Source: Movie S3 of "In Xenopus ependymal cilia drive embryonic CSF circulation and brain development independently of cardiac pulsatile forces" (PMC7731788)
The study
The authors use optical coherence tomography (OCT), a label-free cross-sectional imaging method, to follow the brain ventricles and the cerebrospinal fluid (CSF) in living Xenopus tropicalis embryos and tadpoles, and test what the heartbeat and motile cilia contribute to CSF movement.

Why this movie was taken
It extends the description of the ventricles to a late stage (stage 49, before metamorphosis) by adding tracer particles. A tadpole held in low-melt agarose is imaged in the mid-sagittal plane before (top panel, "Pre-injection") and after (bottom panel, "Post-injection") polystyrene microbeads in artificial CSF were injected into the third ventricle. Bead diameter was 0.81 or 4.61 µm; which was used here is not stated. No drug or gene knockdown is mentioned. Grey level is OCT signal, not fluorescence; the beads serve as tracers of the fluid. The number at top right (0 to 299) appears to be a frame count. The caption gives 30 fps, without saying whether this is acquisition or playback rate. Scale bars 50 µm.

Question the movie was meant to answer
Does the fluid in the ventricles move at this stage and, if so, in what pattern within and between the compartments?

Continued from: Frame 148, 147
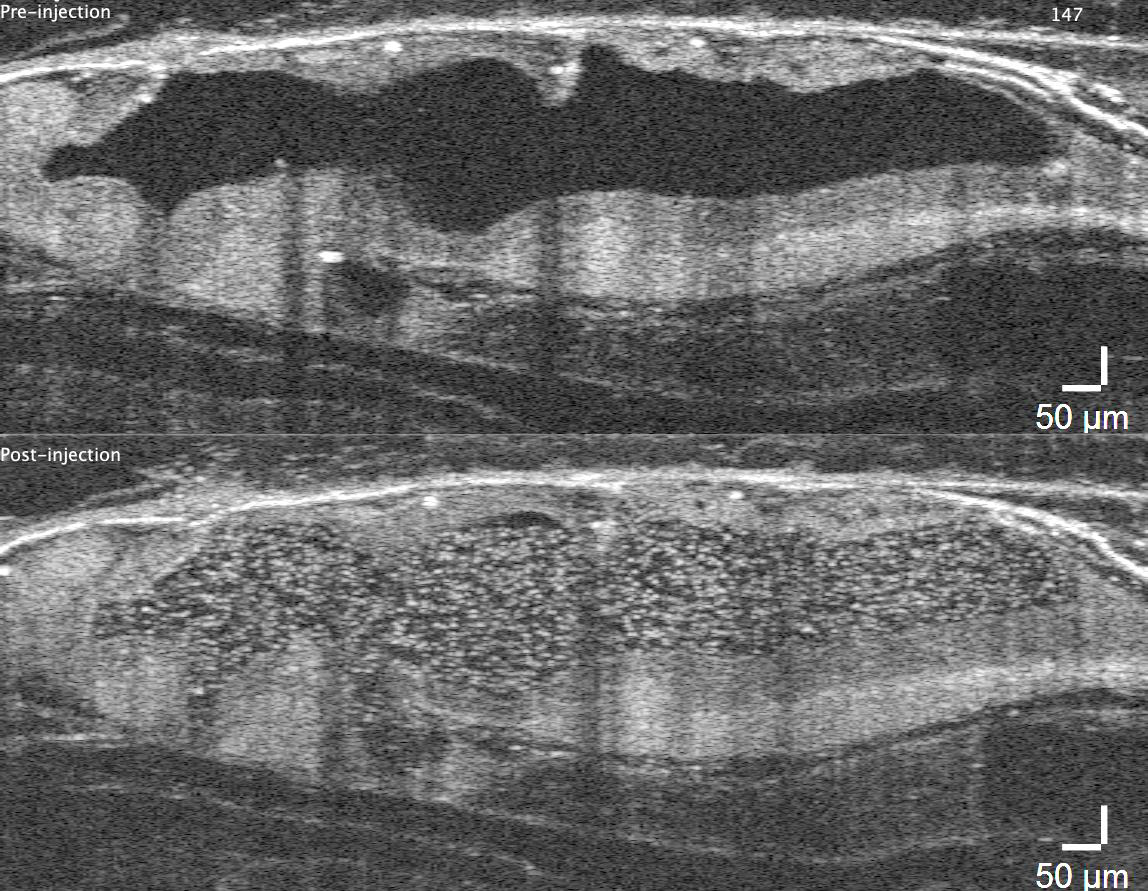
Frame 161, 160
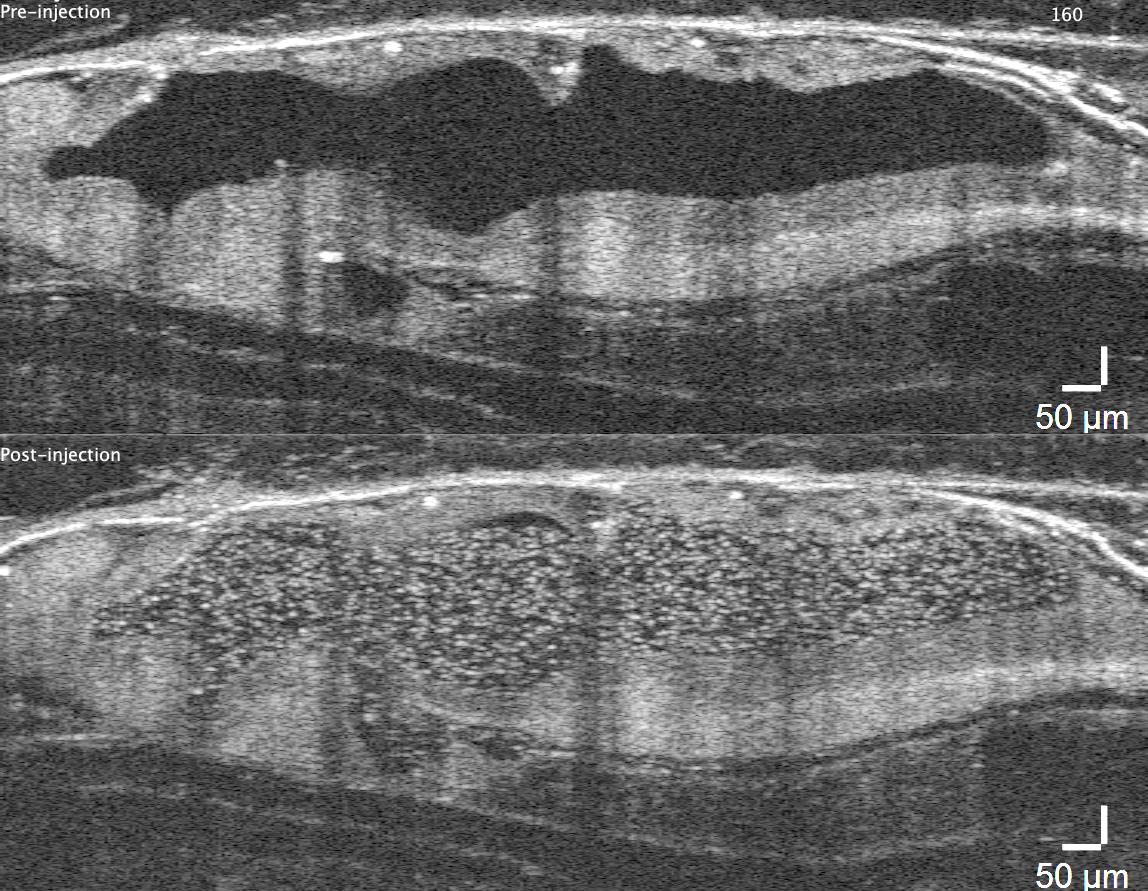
The CSF streams continue unchanged, and the blood vessels give no readable pulse over this interval. The curved bead rows behind the fold at 147 give way to an even field by 160, although the underlying flow is the same: the headward roof jet still arrives, turns down and splits, while the small circulation in the peak behind the fold keeps rising along the fold. Rows and gaps are therefore passing parcels drawn out by a stable flow, and their loss does not mean that an eddy has stopped.

A dark pocket in the roof beside the fold may be a vessel lumen, but its small changes after injection are no larger than frame-to-frame noise. The large dark space beneath the midbrain floor before injection holds no moving blood cells, which makes it a poor candidate for a vessel.

The crescent under the midbrain roof still exchanges few beads. Every chamber stays filled because streams enter and leave together.

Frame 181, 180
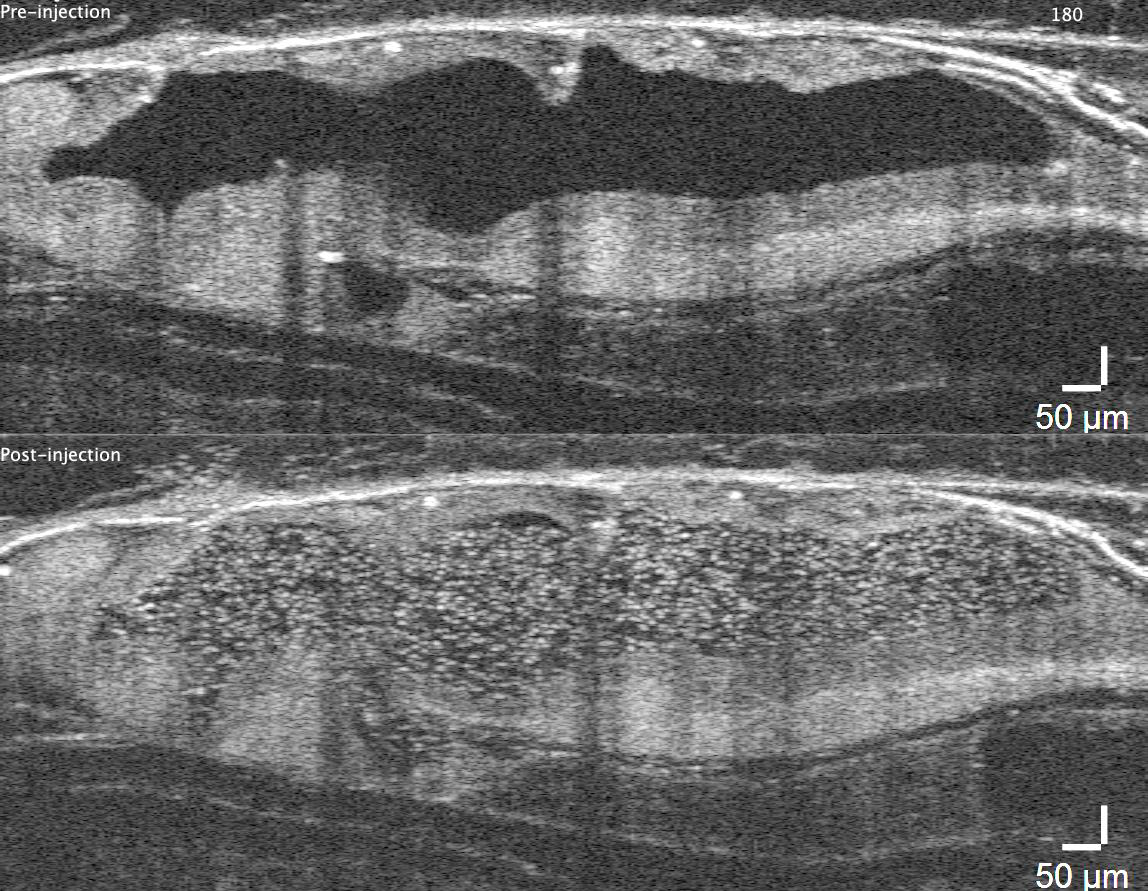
The third ventricle renews the fluid in its narrow front end by circulating it past the wall. Beads drift headward low in the chamber, reach the front end, then climb the slanting front wall and run tailward under the roof, at up to about 6-7 µm per frame near the wall. This explains the small dark gaps and brighter beads that break up the scatter there by clock 180: they are parcels being carried round. The very tip moves more slowly. In Xenopus tadpoles generally, a forebrain circulation of this direction has been described (PMC6470164).

Behind the midbrain-hindbrain fold, the loose curved rows around clocks 170-173 again lie in the bend where the roof jet turns downward, then pass on. They recur because the bend is fixed, while the beads making them change.

The crescent under the midbrain roof is the exception to this renewal, since beads next to it creep at only about 0.3 µm per frame. The streams show no reversals at a heartbeat rhythm.

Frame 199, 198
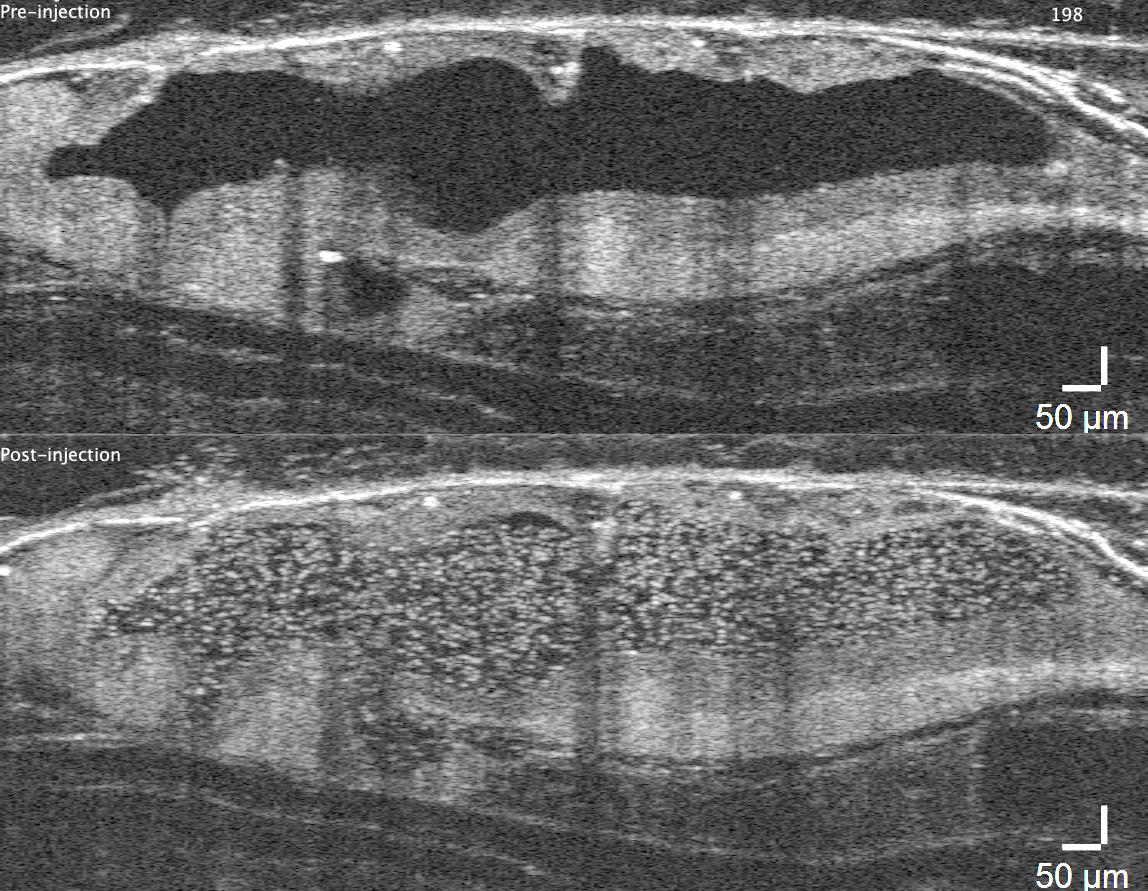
The CSF also fills and slowly turns within a small recess beneath the midbrain floor. Before injection this space is dark, like the ventricular lumen, and shows no moving cells. After injection it holds bead-like grains that circulate slowly, at about 0.7 µm per frame, several times slower than the midbrain floor stream. Sluggish, coherent turning and a bead-textured strip leading down from the passage fit a blind recess of the third ventricle, probably the infundibulum, better than a blood vessel. Oil injected into Xenopus larval ventricles likewise enters the hollow of the infundibulum (PMC3350447). The connection is not followed through the whole plane.

In the uninjected recording, a faint native particle drifts headward beneath the third ventricle's roof from about clock 190, at nearly 3 µm per frame. This matches the upper, headward bead stream and shows again that the circulation does not depend on injection.

The crescent under the midbrain roof stays bead-poor, while beads in the narrow front end keep being replaced.

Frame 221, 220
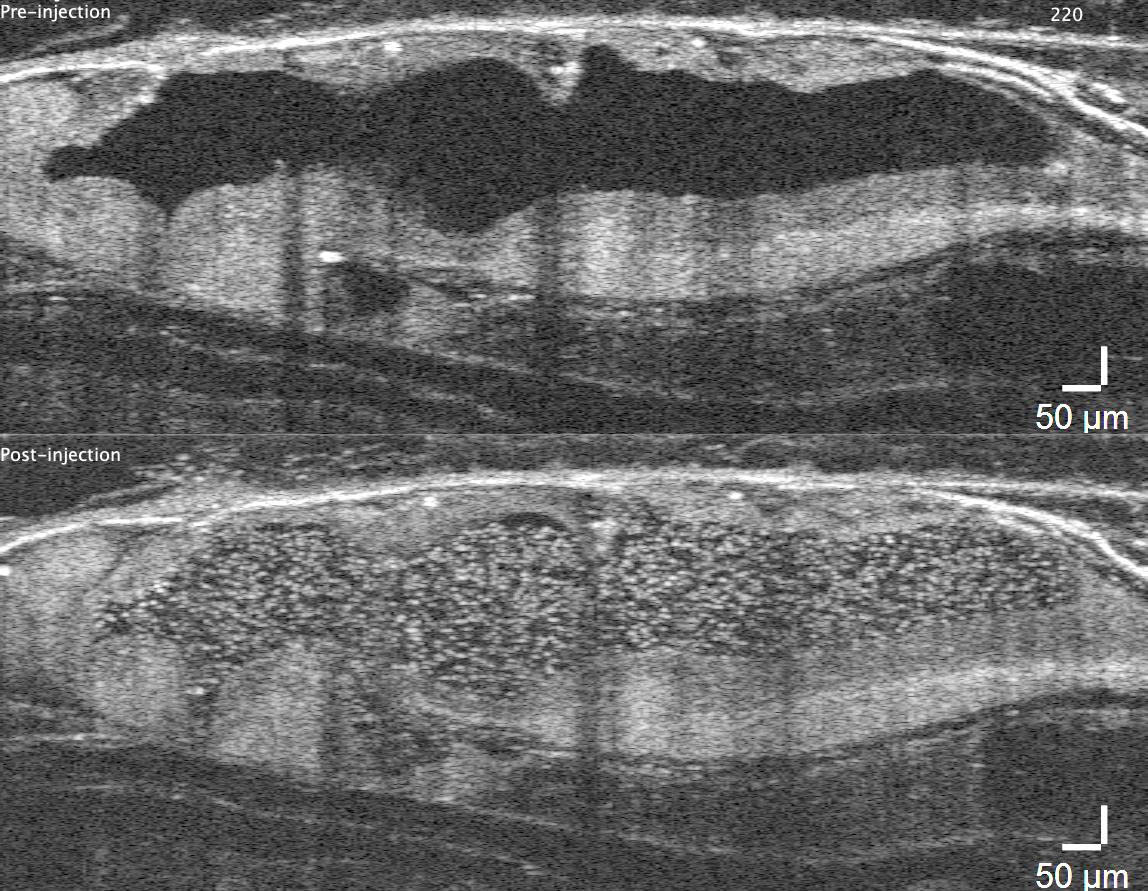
The passage between third and midbrain ventricles carries CSF both ways at once. In its upper part a bead-dense parcel passes headward between about clocks 195 and 214, at 2-3 µm per frame, while beads in its lower part run tailward and down into the midbrain. The passing of denser and sparser parcels probably explains the changing texture there. Bead contrast in the passage and in the peak behind the fold remains within its usual range at 220, and the surrounding tissue keeps its fine pattern, so there is no evidence that the brain rocks sideways.

Native particles before injection again show the route. One continues headward beneath the third ventricle roof to about clock 218. Another runs headward beneath the hindbrain roof between clocks 206 and 211, at nearly 8 µm per frame. The roof current is therefore native and fast, opposite to the floor current, as the beads show.

Such opposed wall streams favour cilia as the drive. The crescent under the midbrain roof persists.

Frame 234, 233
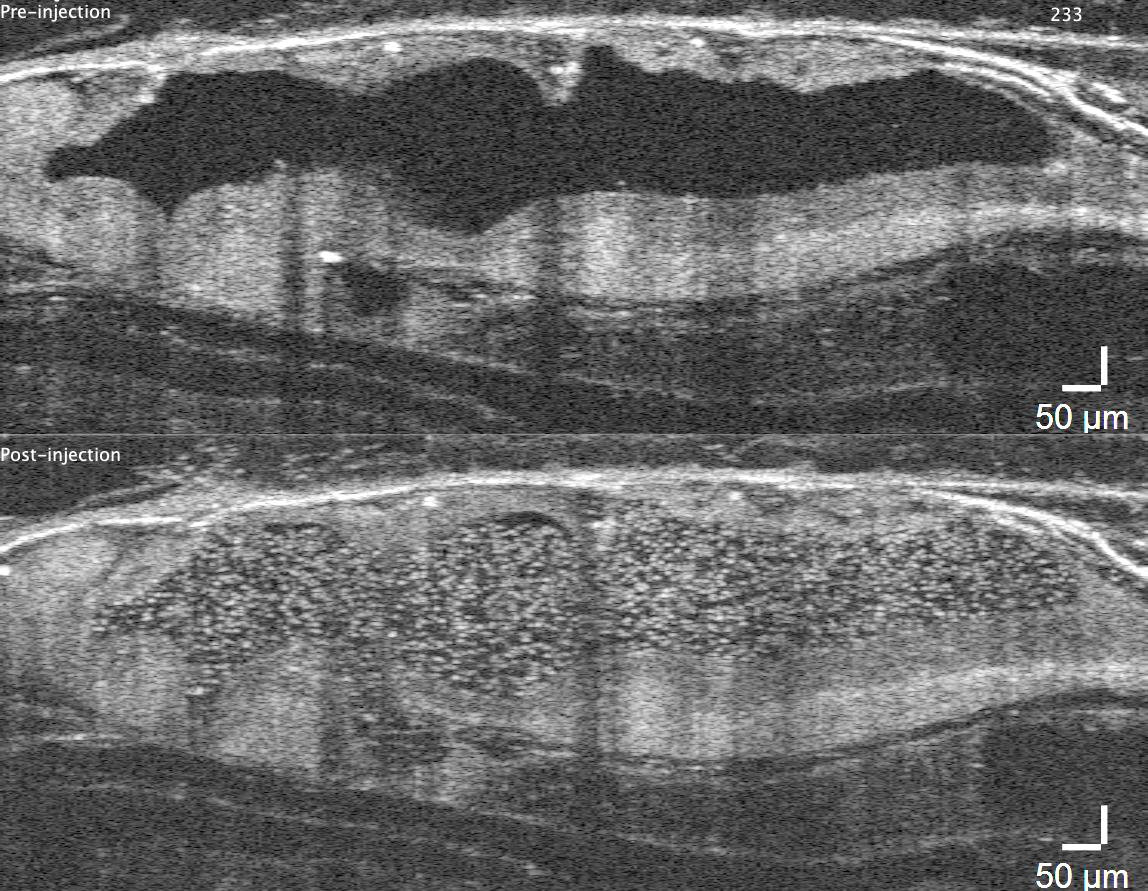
Native CSF streams tailward along the hindbrain floor, now with a clear marker. Before injection, a bright particle appears at the midbrain-hindbrain boundary by clock 220 and has travelled about 50 µm tailward by 233, at close to 4 µm per frame, while the wall beneath it holds still. It never turns back. Its direction and speed repeat those of the particle at clocks 113-126 and match the beads on this floor, so the near-wall current is lasting and independent of injection. Beating ependymal cilia are the likeliest drive.

After injection, a bead-dense parcel moves tailward and down through the lower part of the passage from the third ventricle at about 6 µm per frame, as the upper stream continues headward. The two ventricles therefore go on exchanging fluid.

The crescent under the midbrain roof still mixes poorly. The regular forward motion leaves little room for a large to-and-fro component from the heart.

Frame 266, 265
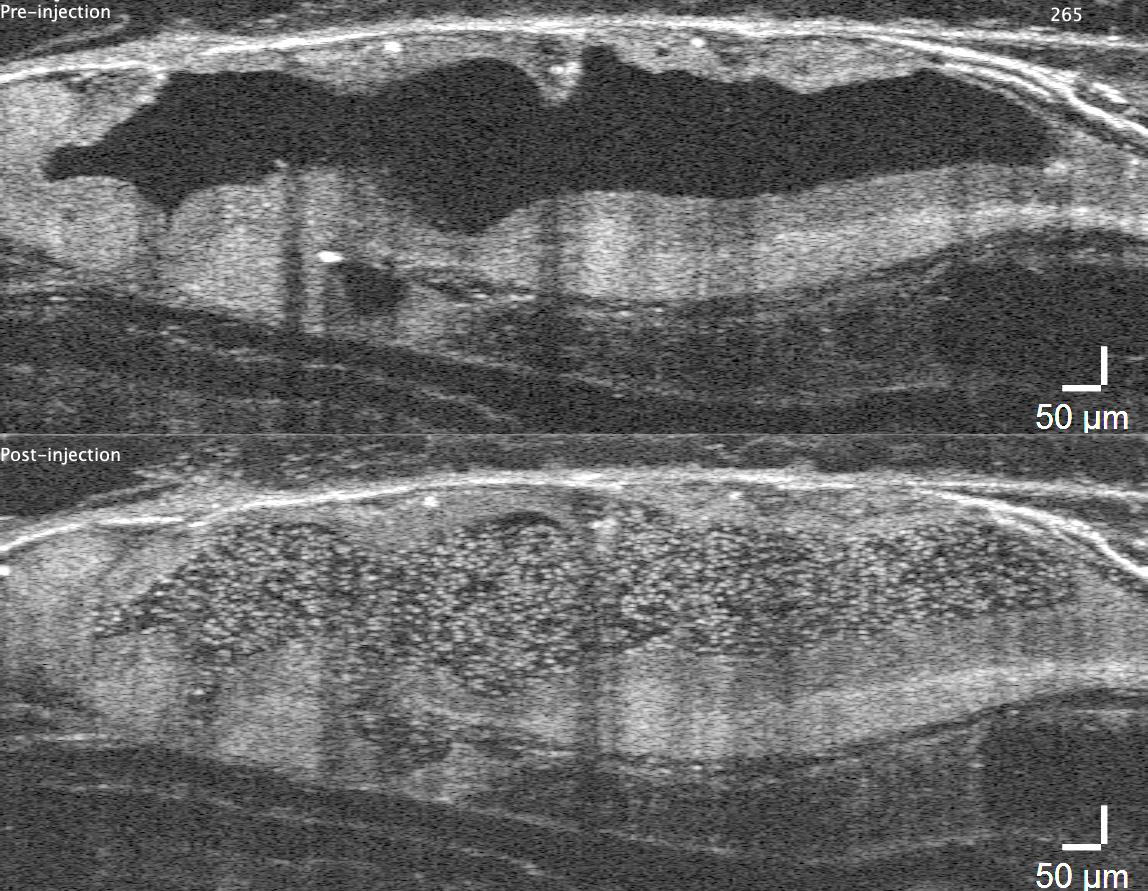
The hindbrain floor current carries a parcel of bead-poor fluid past the front of the chamber. A dark wedge with an oblique row of beads on its tail side appears near the floor around clock 258, and the row moves tailward at nearly 4 µm per frame up to clock 264, at the pace of the surrounding floor beads. The tissue beneath stays bright, so this is not a shadow. The wedge forms where fluid arrives from the midbrain and splits around the nearly still junction, so it is probably sparse fluid delivered by that stream and drawn out as it joins the floor current.

Before injection, two native particles run headward beneath the hindbrain roof around clocks 261-265, at roughly 8-12 µm per frame. Together with the earlier floor particles they outline the same loop that the beads follow: headward above, tailward below.

The crescent under the midbrain roof persists. The flow does not reverse, so heartbeat rocking is at most a small addition to it.

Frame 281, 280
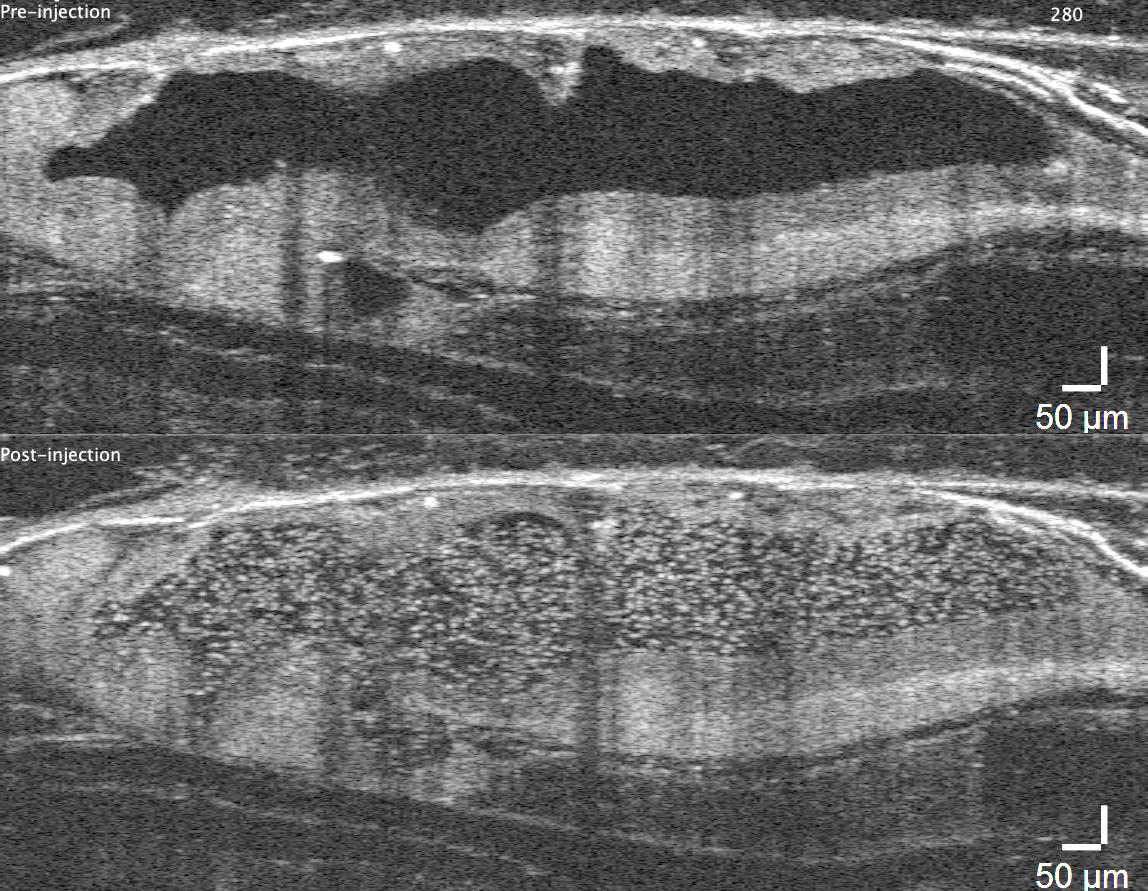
A native particle shows the hindbrain circulation turning the corner. Before injection, one of the particles that came headward beneath the roof slows, bends down and descends about 20 µm between clocks 266 and 274. Bead-loaded fluid makes the same turn there, where the roof jet sinks to rejoin the tailward floor current. The loop was therefore present without beads.

After injection, the bead-poor corner at the front of the floor is cleared by that current. The wedge and oblique row are carried tailward to about clock 268, the gap thins to a strip along the floor by 272, and beads occupy most of the corner by 280. Fluid near a wall shears as it moves, which would stretch the sparse parcel along the ependyma and mix it in.

The crescent under the midbrain roof behaves differently. Beads beneath it creep too slowly to refill it, although its outline can adjust: at 280 it extends farther down the rear side of the chamber as a thin sparse rim.

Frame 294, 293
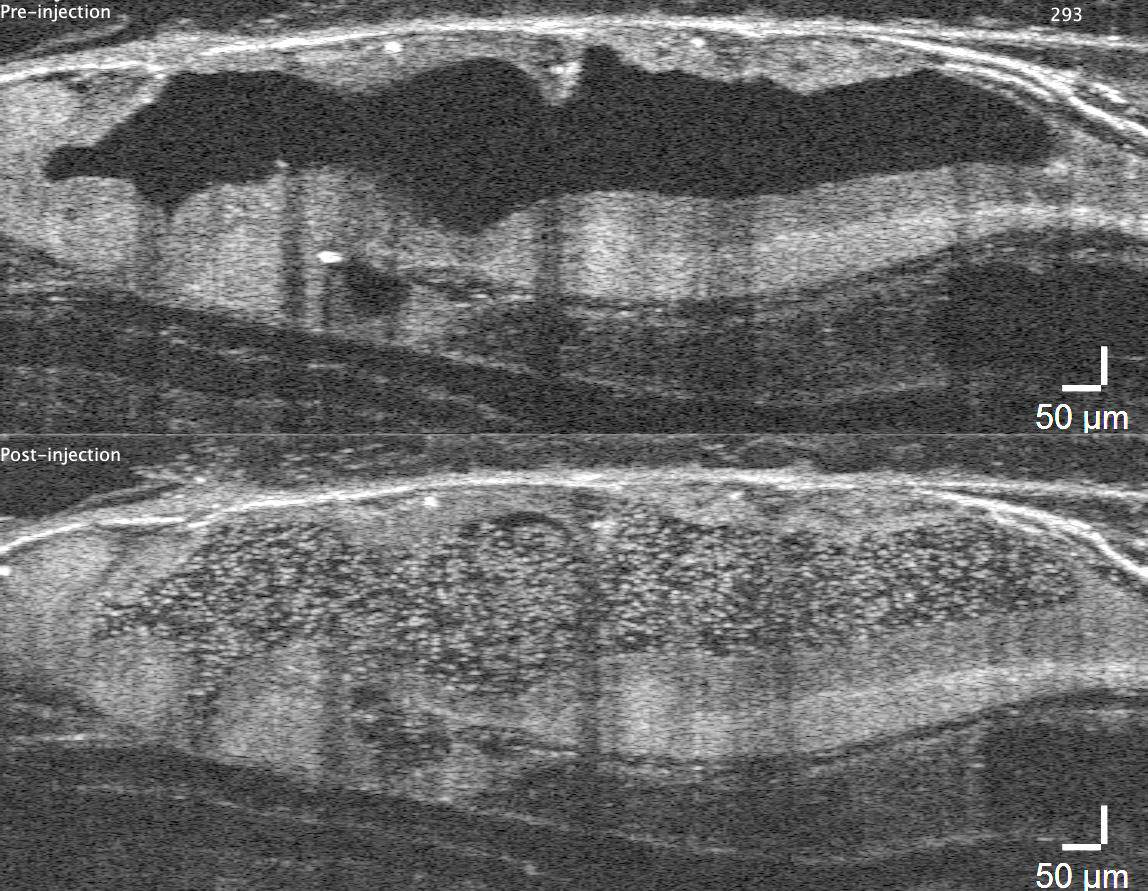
The tailward floor current of the hindbrain sweeps another sparse parcel past the front of the chamber. Around clock 289 a thin bead-poor strip lies along the floor behind the midbrain-hindbrain fold; by 291-293 gaps lie farther back along it. Bead-dense and bead-poor streaks on this floor all shift tailward at about 3-4 µm per frame, so the rearward displacement is transport, even though single gaps change shape as they go. Repeated parcels suggest that fluid reaching this floor from the midbrain is not perfectly mixed.

Under the midbrain roof, the crescent's extension down the rear side varies, but its main part stays bead-poor beside almost stationary fluid. In Xenopus tadpoles generally, the upper midbrain ventricle has the slowest CSF flow (PMC6470164), so poor exchange there fits the known pattern.

Every chamber stays filled by balanced two-way streams. The walls shift too little to make these currents visibly pulse.

